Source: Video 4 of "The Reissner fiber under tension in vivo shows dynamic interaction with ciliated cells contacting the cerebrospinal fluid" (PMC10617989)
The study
The authors image the Reissner fiber, an acellular thread of SCO-spondin lying in the cerebrospinal fluid of the spinal central canal, in living zebrafish larvae, and study its mechanics and its relation to the ciliated cells around it.

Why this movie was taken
It is part of the basic description of the fiber's behaviour. The source is a spinning disk recording (40X, sagittal plane, 40 Hz for 25 s) of one 3 days post fertilization Tg(sspo:sspo-GFP) larva, in which the fiber is GFP-tagged; larvae were normally paralysed. A principal component analysis was run over all pixels, each image being one observation. The movie shows the output of that analysis in grey levels, not raw fluorescence: first component in the top panel, second in the bottom panel. How the components were rendered over time is not stated. Rostral is left, dorsal is up. Scale bar 20 µm. Replay is stated as real time; the printed clock runs from 00:00:00 to 00:00:11 (apparently seconds) in the usable frames.

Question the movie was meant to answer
What kinds of fiber movement, if any, does each of the two main components represent?

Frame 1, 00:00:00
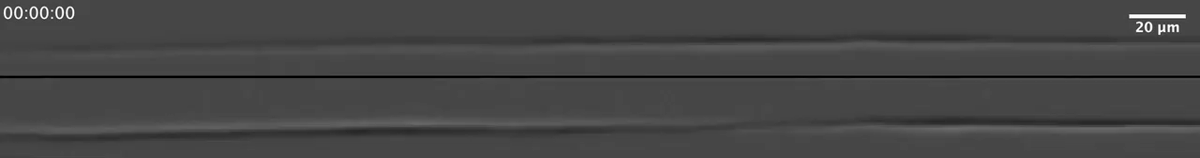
The Reissner fiber is a cell-free thread, built mainly from SCO-spondin that the subcommissural organ and, in the embryo, the floor plate secrete into cerebrospinal fluid. From other work, it runs under tension down the central canal, close to motile cilia and to CSF-contacting neurons that sense spinal bending and need the fiber for normal responses. With the larva normally paralysed, swimming should not bend the canal, so candidate drivers of motion are ciliary beating, CSF flow, heartbeat-linked pulsation and residual muscle or body movement. The analysis asks which coordinated displacements dominate along about 400 µm of fiber.

The SCO-spondin-GFP signal appears here as change rather than fluorescence: a dorsoventral shift lowers signal on one edge and raises it on the other. In the first component, the dark edge stays dorsal and the light edge ventral along essentially the whole visible fiber, as expected if the segment moves as one. In the second, the light edge is dorsal rostrally but ventral caudally, with a faint crossover past mid-field, so the two portions move in opposite directions, like a tilt or a long, shallow bend about a node. Component signs are arbitrary, so absolute direction is unknown, and one frame cannot give the rhythm or the driver.

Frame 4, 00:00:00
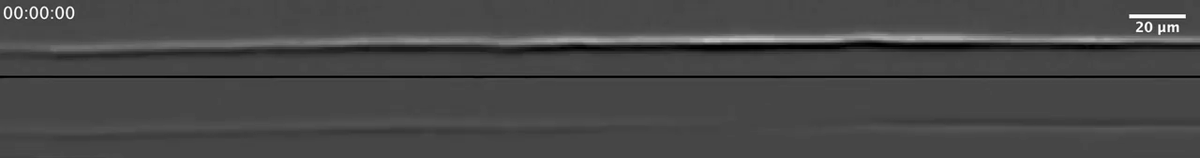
The fiber segment swings as a unit through its average position to the opposite side within about a tenth of a second. In the first component, the weak dark-dorsal, light-ventral pair fades almost to nothing, then returns reversed and much stronger along the whole visible length. This fits the shared dorsoventral shift proposed earlier. Each panel behaves as one fixed spatial pattern that is scaled up, down or through zero, so the simultaneous change along the fiber cannot by itself rule out a lag between rostral and caudal parts. A thread under tension would move like this if it were pushed over a long stretch or displaced from beyond the field. The contrast is strongest mid-field to caudally, so the shift may be uneven there, although local brightness or focus could contribute.

The opposed tilt or bend does not follow the same course: the second component vanishes and returns only faintly while the first peaks. The fiber's shape is therefore a changing mix of both modes. The speed excludes slow drift as the sole cause, but cilia, CSF pulsation and brief body movement all remain possible, because the canal wall is not visible.

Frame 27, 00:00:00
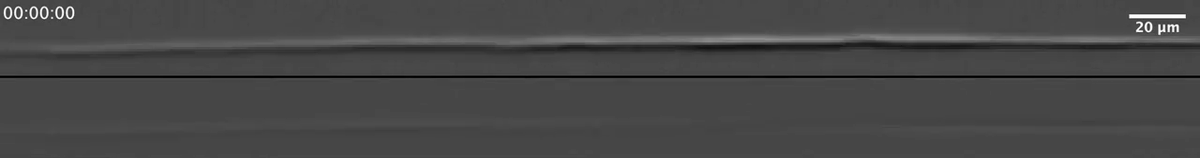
The fiber stays displaced to the same side of its average position, and the size of that shift fluctuates within a second. In the first component, the light-dorsal, dark-ventral pair weakens, strengthens, eases, strengthens again and finally fades, without reversing. This looks more like jostling around an offset position than a regular swing; fiber tension probably supplies the restoring pull, while small, irregular pushes from cilia or CSF could keep disturbing it.

The opposed tilt or bend appears and fades twice with the same polarity and the same crossover. It is visible when the shared shift is weaker, nearly absent at one strong shift, and present at the next, so neither motion simply follows the other.

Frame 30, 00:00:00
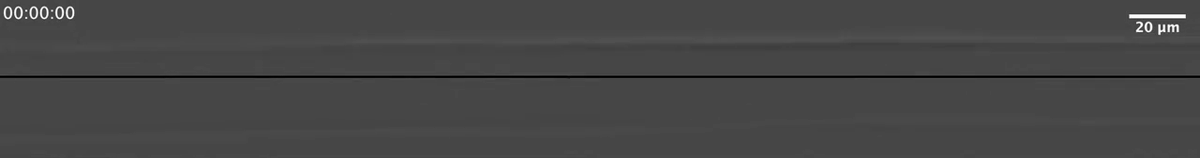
The fiber segment has come back almost to its average dorsoventral position within the same clock second, as a tensioned thread would once a push weakens. In the first component, the strong light-dorsal, dark-ventral pair collapses to a faint trace with the same polarity along the visible length. The shared shift has therefore relaxed toward zero without clearly crossing to the other side.

The opposed tilt or bend stays small but seems to have changed sign: its faint light edge now lies ventral rostrally and dorsal caudally, the reverse of before. If so, the two ends have exchanged directions while the shared shift kept its own, another sign that the two movements vary separately. The contrast is low, so this reversal is tentative.

Fiber tension probably supplies the return, with CSF drag damping it, but a weakening ciliary or CSF push, or body movement carrying the canal back, would look the same.

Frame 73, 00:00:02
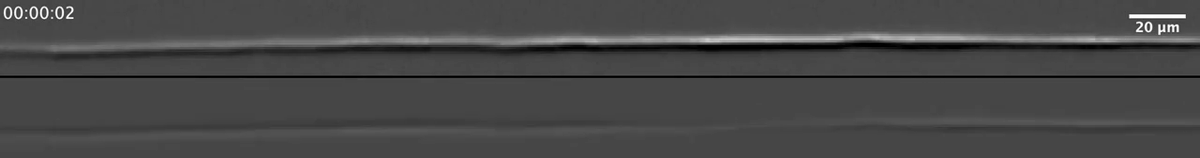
The fiber springs back to the same side of its average position, then drops to average once more, about a third of a second after the first time. In the first component, strong light-dorsal, dark-ventral contrast returns, collapses almost to nothing at about 1.3 s along the whole length, and is at full strength again within about 0.07 s. For the rest of the interval the offset fluctuates but stays large, without reversing. Both near-returns were therefore brief excursions, not lasting relaxation.

The opposed tilt or bend changes sign several times. It regains its light-dorsal rostral, light-ventral caudal polarity while the shared shift is large, flips clearly during the collapse to light-ventral rostrally and light-dorsal caudally, and then alternates weakly, ending reversed. The flip makes the earlier tentative sign change more credible. Similar shared shifts accompany opposite tilts, so the two motions vary separately.

In younger embryos, central canal cilia beat at roughly 13 to 45 Hz (PMC6989091), so one beat probably cannot sustain this offset. Slower CSF or body displacement, or many beats acting together, could hold it, with faster pushes producing the fluctuations and the brief collapse.

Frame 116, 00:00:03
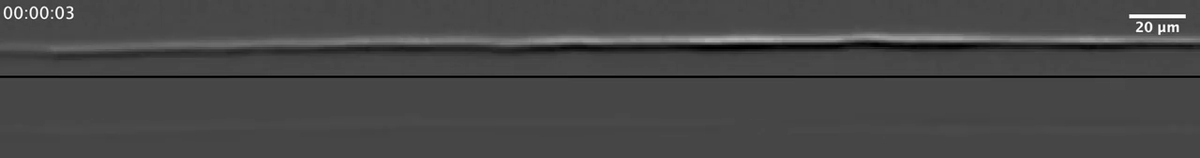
The fiber stays offset to the same side for more than another second while its rostral and caudal parts see-saw on top of that offset. In the first component, the light-dorsal, dark-ventral pair fluctuates and eases twice without reversing. Around the first easing, near 2.9 s, the tilt is strong in its reversed form (light-ventral rostrally, light-dorsal caudally). It is gone within about 0.13 s, then turns to the opposite polarity as the shared shift peaks, near 3.2 s, and flips back more weakly about a quarter second later. The second easing comes with almost no tilt. A weaker shared shift therefore does not always bring a tilt, and a strong one does not suppress it.

If light marks where the fiber has gone, the first easing is mainly the rostral part relaxing toward average while the caudal part stays displaced dorsally, as an uneven push along a tensioned thread could produce. The second is a more even retreat of the whole segment. A slower CSF or body displacement probably maintains the offset.

PCA makes the components uncorrelated over the recording, so their separate variation does not by itself indicate separate drivers.

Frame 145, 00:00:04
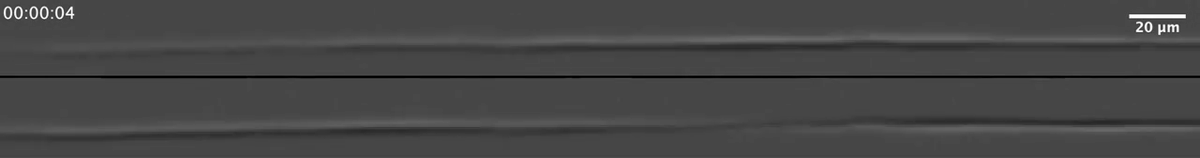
The fiber loses its shared offset, dips briefly to the other side of its average position and see-saws. From strong displacement, the first component collapses almost to nothing in about 0.13 s, then shows a short, clear dark-dorsal, light-ventral pair along the whole length before fading again. Around that dip, the second goes from light-ventral rostrally and light-dorsal caudally, through nothing at the deepest point, to the opposite, within about 0.13 s. If light marks where the fiber has gone, the segment drops slightly ventral of average almost without tilt, and the rostral part swings from ventral to dorsal while the caudal part does the reverse. The shared shift then rebuilds with its earlier polarity and eases again, leaving a prominent tilt.

A heavily damped thread returning to rest should not cross it unaided, so either a push drove this dip or the true rest lies ventral of average. Tension could still supply part of the fast return; canal movement could also carry the fiber back. Uneven pushes along the segment, from cilia or CSF, could produce the tilt. The unchanging crossover does not prove a physical pivot, because PCA favours a sign-changing second pattern after a uniform first.

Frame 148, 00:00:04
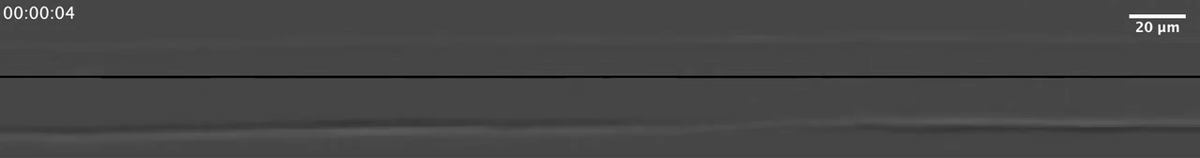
The fiber see-saws again, and faster: the tilt reverses in little more than a tenth of a second. The second component goes from strongly light-dorsal rostrally and light-ventral caudally, through almost nothing, to a weaker opposite pattern. If light marks where the fiber has gone, its rostral part drops ventrally while its caudal part rises. The shared shift fades without reversing, so the segment passes close to its average shape before keeping an almost pure tilt.

At this small scale CSF drag should outweigh inertia, so a tensioned thread should not overshoot its resting shape. The reversal therefore probably needs a fresh, uneven push, although the average may not be the true resting shape. The speed suits cilia better than a slow CSF or heartbeat-linked pulse alone, but canal movement is not excluded, and 40 Hz sampling could alias beating that in younger embryos often approaches 40 Hz (PMC6989091).

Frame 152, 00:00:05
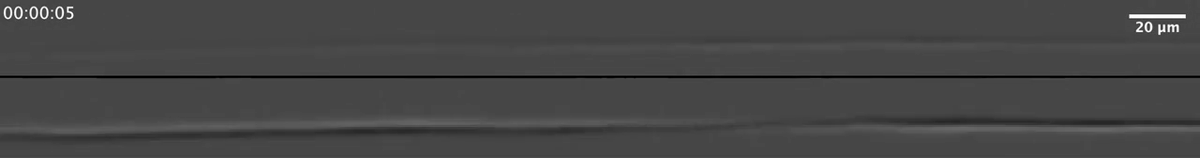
The fiber see-saws back the other way just as fast, now swinging further from its average shape. The second component goes from light-ventral rostrally and light-dorsal caudally, through a faint trace, to a stronger light-dorsal rostral, light-ventral caudal pattern in little more than a tenth of a second. If light marks where the fiber has gone, the rostral part has risen while the caudal part has dropped. The shared shift stays near zero, so this is almost purely the opposed motion.

With the previous reversal, this completes a back-and-forth. Tension alone should only bring a heavily damped thread toward rest, so pushes of alternating direction are likely. Nearby cilia could supply them, but a small body twitch could too, and sampling is too coarse to read a beat rhythm.

The contrast does not grow steadily toward the ends, as simple rigid rotation might predict. Measured against the shared shift, which cancels local fiber brightness if that shift is uniform, the opposed pattern is steepest near the crossover and flattens toward both ends, favouring a shallow S-shaped bend.

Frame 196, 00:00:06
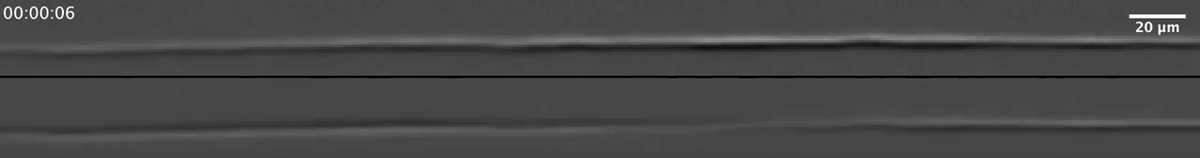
The fiber segment returns to its favoured side and leaves it several times over about a second and a half. The first component goes from a faint trace of the opposite polarity to light-dorsal, dark-ventral contrast, falls almost to nothing near 5.4 s, climbs to its strongest near 5.9 s, falls almost to nothing again near 6.2 s, and returns. If light marks where the fiber has gone, the whole segment rises dorsally at least three times, without a clear ventral crossing between them.

The tilt or bend shrinks at first and then fluctuates in both polarities. It is small at the second collapse, so this part of the fiber then passes close to its average shape. Just before the end it becomes very strong, light-dorsal rostrally and light-ventral caudally, and then flips to the opposite within about 0.07 s while the shared shift stays moderate. The caudal part finishes displaced further dorsally than the rostral part.

Repeated departures to one side suggest intermittent pushes with a directional bias, perhaps from CSF pulsation or body movement carrying the canal; cilia could add the fast changes of tilt. The bias may not be lasting: in a mean-centred analysis, displacements must balance over the full recording, so average need not mean resting position.

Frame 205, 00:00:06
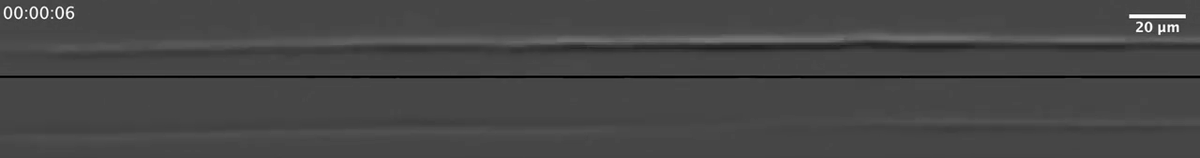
The fiber segment briefly flips to the other side of its average position, then returns to its favoured side, all within about a quarter of a second. In the first component, the light-dorsal, dark-ventral pair weakens, reverses clearly along the whole length within about 0.07 s, and flips back just as fast before strengthening.

The tilt keeps its polarity throughout (light-ventral rostrally, light-dorsal caudally). It dips slightly, strengthens through the shared reversal, then almost vanishes. If light marks where the fiber has gone, both components lower the rostral part at the reversal but oppose each other caudally. The dip is therefore probably stronger rostrally, although the caudal cancellation cannot be measured if the panels differ in contrast scale. The fiber then passes through tilt to a nearly uniform dorsal offset.

A heavily damped thread should not cross its resting shape unaided, so a short, uneven push is likely, from cilia, a CSF pulse or a small twitch. Like the dip near 4 s, this crossing weakens the idea of one-sided pushes: the fiber is pushed both ways, or its true rest lies ventral of average.

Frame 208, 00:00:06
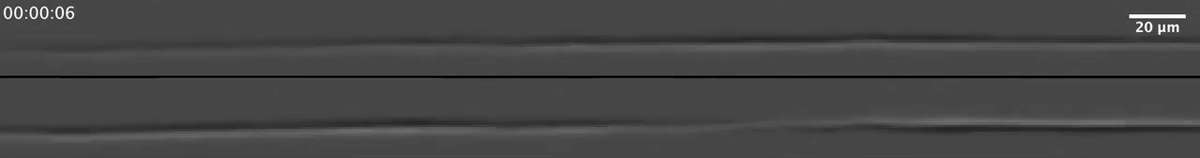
The fiber dips to the other side of its average position again, unevenly and in little more than a tenth of a second. The first component goes from clear light-dorsal, dark-ventral contrast through almost nothing to a clear reversal along the whole length. The tilt also nearly vanishes midway, then regrows much stronger with its earlier polarity (light-ventral rostrally, light-dorsal caudally). In these two modes, the segment passes close to its average shape before its rostral part drops ventrally; caudally the two displacements oppose each other.

This repeats the previous dip's combination within the same clock second, so a recurring push stronger rostrally is plausible, from local cilia, a CSF pulse or a twitch. Two events do not establish a rhythm, and the wall and cilia remain unseen.

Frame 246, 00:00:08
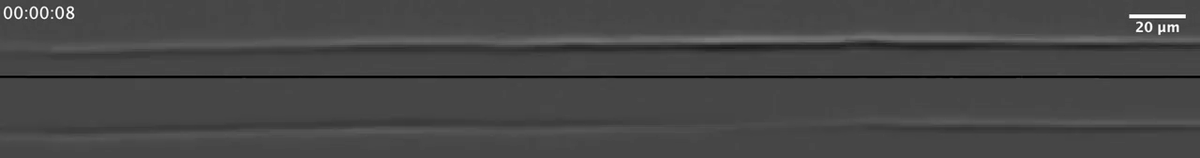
The fiber segment makes its largest swing of this stretch at about 7.4 s, from ventral to strongly dorsal of average in roughly 0.13 s if light marks where it has gone. After the rostral dip it passes near average, rises dorsally without tilt, and returns to average with a marked tilt. The first component then turns dark-dorsal, light-ventral while the tilt is nearly absent, and flips to very strong light-dorsal, dark-ventral contrast, again almost without tilt. Midway through the flip a moderate tilt shows, so the swing begins and ends evenly but is not uniform throughout. Over the next half second the offset fluctuates and the tilt changes sign several times, strongest as light-ventral rostrally and light-dorsal caudally. Near 8 s the shared shift reaches zero with a strong tilt, then both partly return.

A swing with such even end positions suggests a long-range driver, such as CSF pulsation or body movement carrying the canal, with local ciliary pushes adding the tilt. Finer bends in higher components are not shown.

The ventral excursion without tilt weakens the idea of a recurring, rostrally stronger push, since ventral shifts do not always come with the same tilt.

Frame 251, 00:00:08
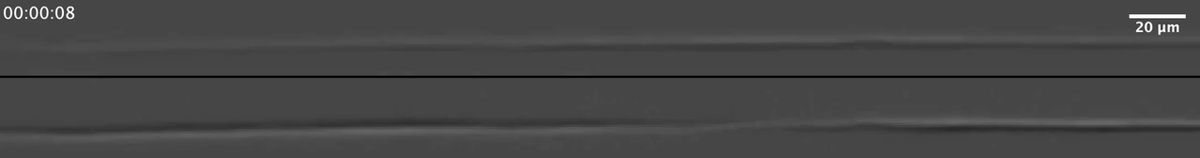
The fiber segment loses its tilt, then its dorsal offset, and tilts again, all within about a fifth of a second. The second component fades to a trace while the first stays moderately light-dorsal, dark-ventral; one frame later both are almost zero. The second then returns strongly with its earlier polarity (light-ventral rostrally, light-dorsal caudally), and the first returns only weakly. If light marks where the fiber has gone, the rostral part drops ventrally while the caudal part rises.

In a damped thread under tension, shorter bends should relax before longer ones, so the tilt fading first fits passive recoil. Earlier dips kept their tilt while the shared shift collapsed, however, so this order is not a rule. The renewed tilt could come from a fresh, uneven push, by cilia, CSF or a small twitch, or from recoil toward a resting shape that differs from the average. The offset collapses between neighbouring frames, so its actual time course, and any faster beat behind it, is unresolved.

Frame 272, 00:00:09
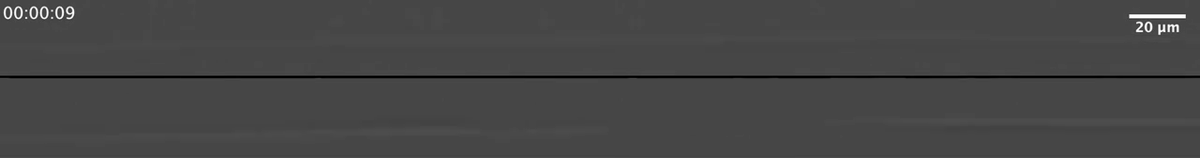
The fiber segment makes two separate dorsal shifts within roughly 0.7 s, if light marks where it has gone. At first the shared shift fades to zero while the tilt stays strong (light-ventral rostrally, light-dorsal caudally). The first component then turns strongly light-dorsal along the whole length, as the tilt flips weakly and returns at moderate strength. Both fall toward average, and the fiber swings dorsally again, further this time. That second shift starts almost without tilt, but at its height the tilt appears in the opposite polarity, so the rostral part then lies furthest dorsally. One frame later both components are almost gone, with only a trace of the earlier tilt.

The nearly even start of the second shift favours a long-range driver such as CSF pulsation or canal movement. The peaks are about a third of a second apart, which is compatible with published larval heart rates of roughly 2 to 4 Hz (PMC8533103, PMC8771564), but two peaks are not a rhythm and no heartbeat is recorded.

The tilt outlasting the first shared shift is the reverse of the order expected from passive recoil, so continued uneven forcing is likelier.

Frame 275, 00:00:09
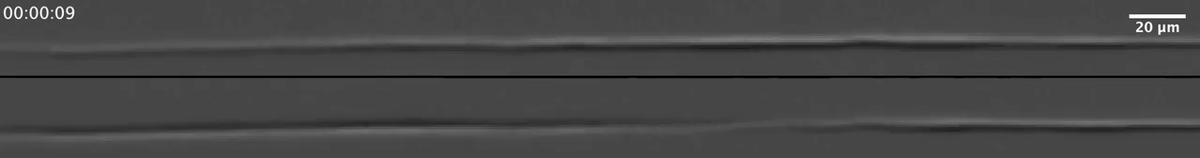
The fiber segment leaves its near-average shape again, this time combining a dorsal offset with a marked tilt, within the same clock second. From almost nothing, the first component becomes clearly light-dorsal, dark-ventral along the whole length, while the trace of tilt grows with its polarity unchanged (light-ventral rostrally, light-dorsal caudally). If light marks where the fiber has gone, the two movements add caudally and oppose each other rostrally, so the caudal part should now lie furthest dorsally.

This is another dorsal shift soon after the previous two, but smaller and with the opposite tilt to the last. A recurring long-range drive, such as CSF pulsation or canal movement, could supply the shared part, with cilia or uneven flow adding the variable tilt. Recoil toward a resting shape away from the average remains possible. The interval is not timed finely enough to test a heartbeat rhythm.

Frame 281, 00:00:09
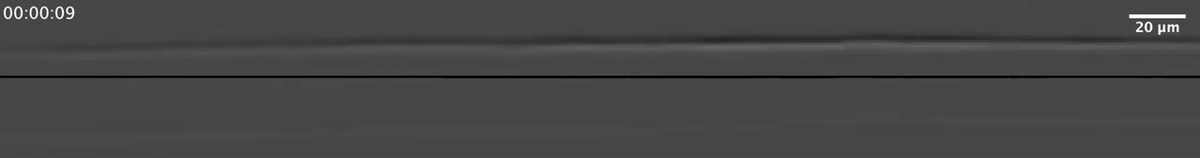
The fiber segment swings from dorsal to ventral of average, with its rostral part apparently leading, if light marks where the fiber has gone. Both components first strengthen slightly. The shared shift then fades to a faint light-dorsal pair while the tilt stays strong, leaving the rostral part ventral and the caudal part still dorsal. One movie frame later the tilt has almost vanished and the shared shift has reversed to a modest dark-dorsal, light-ventral pair. The caudal part has therefore dropped to join the rostral part in a nearly uniform, small ventral offset.

This order would fit a disturbance passing caudally, such as a CSF pulse or a small body movement carrying the canal, but a rostral push followed by a separate long-range one would look similar. The tilt again outlasts the shared shift, so simple passive recoil remains a poor fit.

Although a fixed pattern hides any travelling wave within each component, two components changing out of step can together reveal a lag along the fiber.

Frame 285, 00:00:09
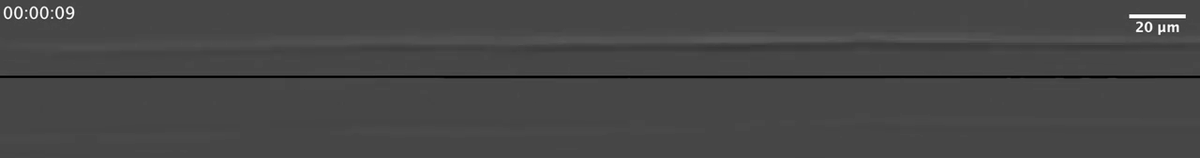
The fiber segment rebounds from slightly ventral to slightly dorsal of average in little more than a tenth of a second, if light marks where the fiber has gone. The first component goes from modest dark-dorsal, light-ventral contrast through almost nothing to a weaker light-dorsal, dark-ventral pair along the whole length, so the dorsal offset is smaller than the ventral one it replaces.

Midway, the faint tilt seems to flip to light-dorsal rostrally and light-ventral caudally, then returns as a trace of its earlier polarity. The rostral part may therefore have risen first and the caudal part followed, matching the rostral lead of the preceding ventral swing. That would fit successive disturbances passing caudally, but the tilt is close to the noise and appears in one frame only.

A CSF pulse or canal movement could supply the even swing. Recoil toward a resting shape dorsal of average would also explain the crossing without a fresh push.

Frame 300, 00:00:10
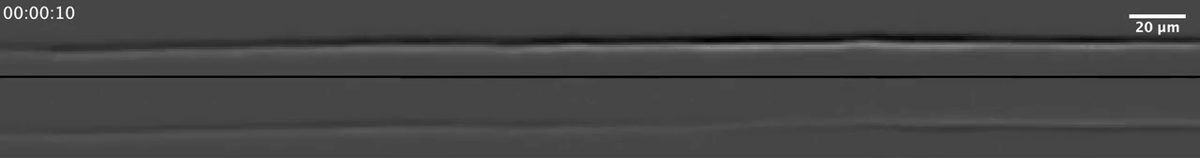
The fiber segment drops ventrally twice, each time out of a tilt in which its rostral part is already low, if light marks where it has gone. The tilt (light-ventral rostrally, light-dorsal caudally) grows while the shared shift is zero, then strengthens with a dorsal offset. Within about 0.13 s the first component flips to strong dark-dorsal, light-ventral contrast and the tilt almost fades, so mainly the caudal part has fallen. The tilt then regrows before the shared shift weakens markedly, and the shared shift returns ventrally as the tilt fades. The shared shift also looks unchanged for one frame, which may be a display hold and should not be read as a sustained push.

The ventral peaks lie roughly a quarter second apart. That is faster than one push per beat at 2 to 3 Hz, but it would fit the roughly 4 Hz reported for larvae at 28 °C (PMC8771564), so a heartbeat-linked CSF pulse is not excluded. Canal movement or loosely coordinated cilia remain possible.

Between the drops the caudal part seems to rise while the rostral part stays lower, so the rostral lead suggested for the last rebound is not consistent, and neither is a disturbance always passing caudally.

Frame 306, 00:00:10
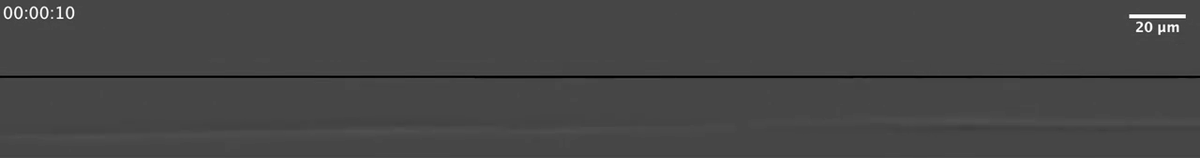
The fiber segment returns from ventral of average to nearly its average shape in about one movie frame, if light marks where it has gone. Its strong shared shift (dark-dorsal, light-ventral in the first component) disappears along the whole length. The weak tilt keeps its polarity (light-ventral rostrally, light-dorsal caudally) and fades only slightly, so the return is almost entirely a shared movement. The first two frames are practically identical and may be a repeated image, so the apparent pause before the return says nothing about how long the push lasted.

A thread under tension could recoil this way once a downward push ends. An opposing CSF pulse or canal movement carrying the fiber back is equally possible, and one frame at average cannot show whether the fiber stops there or is passing through.

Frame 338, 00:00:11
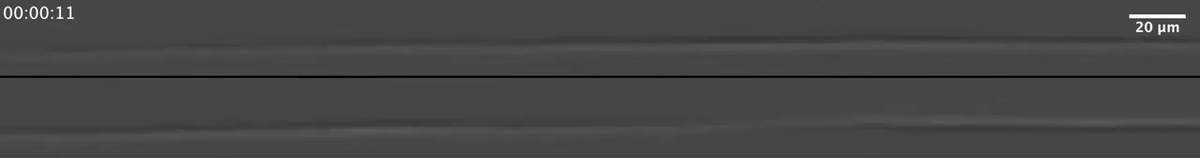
The fiber segment swings ventrally several times in about a second, with only one small dorsal recovery, if light marks where it has gone. The first component becomes strongly dark-dorsal, light-ventral as the tilt disappears, crosses briefly to a weak dorsal pair, then stays near zero while the tilt grows strong (light-ventral rostrally, light-dorsal caudally). The shared shift returns more strongly, near 10.8 s, eases as a very strong tilt of the same polarity appears, and drops ventrally once more near 11 s as the tilt vanishes. It ends as a weak pair with some tilt. In the two strong tilts the rostral part appears to stay low while the caudal part rises and falls.

CSF pulses, canal movement or loosely coordinated cilia could each drive this. The ventral peaks are unevenly spaced, about half a second and then a fifth of a second apart, so they do not form a regular heartbeat-like series.

The dorsal "favoured side" and early tilt polarity were not lasting preferences, because ventral shifts dominate here and the tilt has mostly kept one polarity since about six seconds. A slow displacement of the fiber therefore underlies the fast movements; without the canal wall in view, drift of the fiber within the canal and drift of the body cannot be told apart.

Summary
The Reissner fiber is a thread of SCO-spondin, known from other work to be under tension in the cerebrospinal fluid. Here it never settles, moving dorsoventrally around its average position through a changing mix of shared shift and opposed tilt. Directions assume that light marks where the fiber has gone.

The segment crossed from ventral to dorsal of average in about a tenth of a second at the start and stayed mostly dorsal until about 4 s, dropping to average for single moments at about 0.9 and 1.3 s. At about 4.2 s it dipped briefly ventral, and at 4–5 s it see-sawed rapidly, mostly with a small shared shift. Repeated dorsal shifts followed, interrupted by ventral dips at about 6.7 and 6.9 s, and a large ventral-to-dorsal swing at about 7.4 s. Mixed swings in both directions came at 9 s, and mostly ventral ones at 10–11 s.

Tension probably restores the fiber while CSF drag damps it. Cilia, CSF pulsation, residual muscle activity or body movement could drive it; none was recorded here. In the study's other recordings, the fiber of a fixed larva stays still to within about 0.02–0.03 µm, whereas a live fiber moves by about 0.12 µm (standard deviation) without matching movement of the structures beside it. The live motion there is therefore not microscope vibration and is unlikely to be simple canal movement; whether this holds for the present larva is not shown.

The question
The movie answers this clearly for the spatial patterns and partly for the physical movements. The first component is a dorsoventral shift of the whole visible segment: one polarity runs along its full length, almost alone at 3.9 s and reversed between 0 and 3 s. The second is an opposed movement, in which rostral and caudal parts go in opposite directions about a crossover past mid-field; it is clear at 0 s and reversed at 9 and 11 s. Direct tracking of the raw fiber in another live recording gives the same pair, a shared shift and then an opposed movement, so the pair reflects real displacement.

A rigid tilt and a shallow bend are not cleanly separated, but the opposed pattern is steepest near the crossover and flattens toward both ends relative to the shared shift, which favours a shallow S. PCA tends to produce such a pair. Variance shares, absolute direction, lateral motion and sliding along the fiber are not shown.

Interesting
1. The tilt reversed in about 0.13 s or less at 4–5 s while the shared shift was near zero, and within about 0.07 s at 6.5 s. This could mean uneven local forcing, perhaps by cilia, which in younger embryos beat at roughly 13 to 45 Hz (PMC6989091) and would be aliased at 40 Hz. Confidence is high for the reversals, low for the cause. Test: faster imaging with labelled cilia, in cilia-motility mutants.

2. Fast movements ride on a slower change: shifts were mostly dorsal early and ventral late, and the tilt mostly kept its later polarity from about 6 s. Slow change in fiber tension or CSF flow, or canal or body drift, could explain it. In another live recording the fiber drifted by about 0.3 µm over 10 s while structures beside it moved 0.1 µm or less, which favours movement of the fiber itself. Confidence is high for the trend, low for the cause. Test: track the canal wall alongside the fiber and subtract its motion.

3. The rostral part seemed to lead one ventral swing at 9 s, which could be a disturbance passing caudally. Confidence is low, since other swings did not match and the two components show no consistent order over the movie. Nor do they show a single sharp rhythm at heartbeat rates of 2–4 Hz. Test: measure lags from raw-fluorescence kymographs at several positions while recording heartbeat, then repeat with the heart briefly stopped.

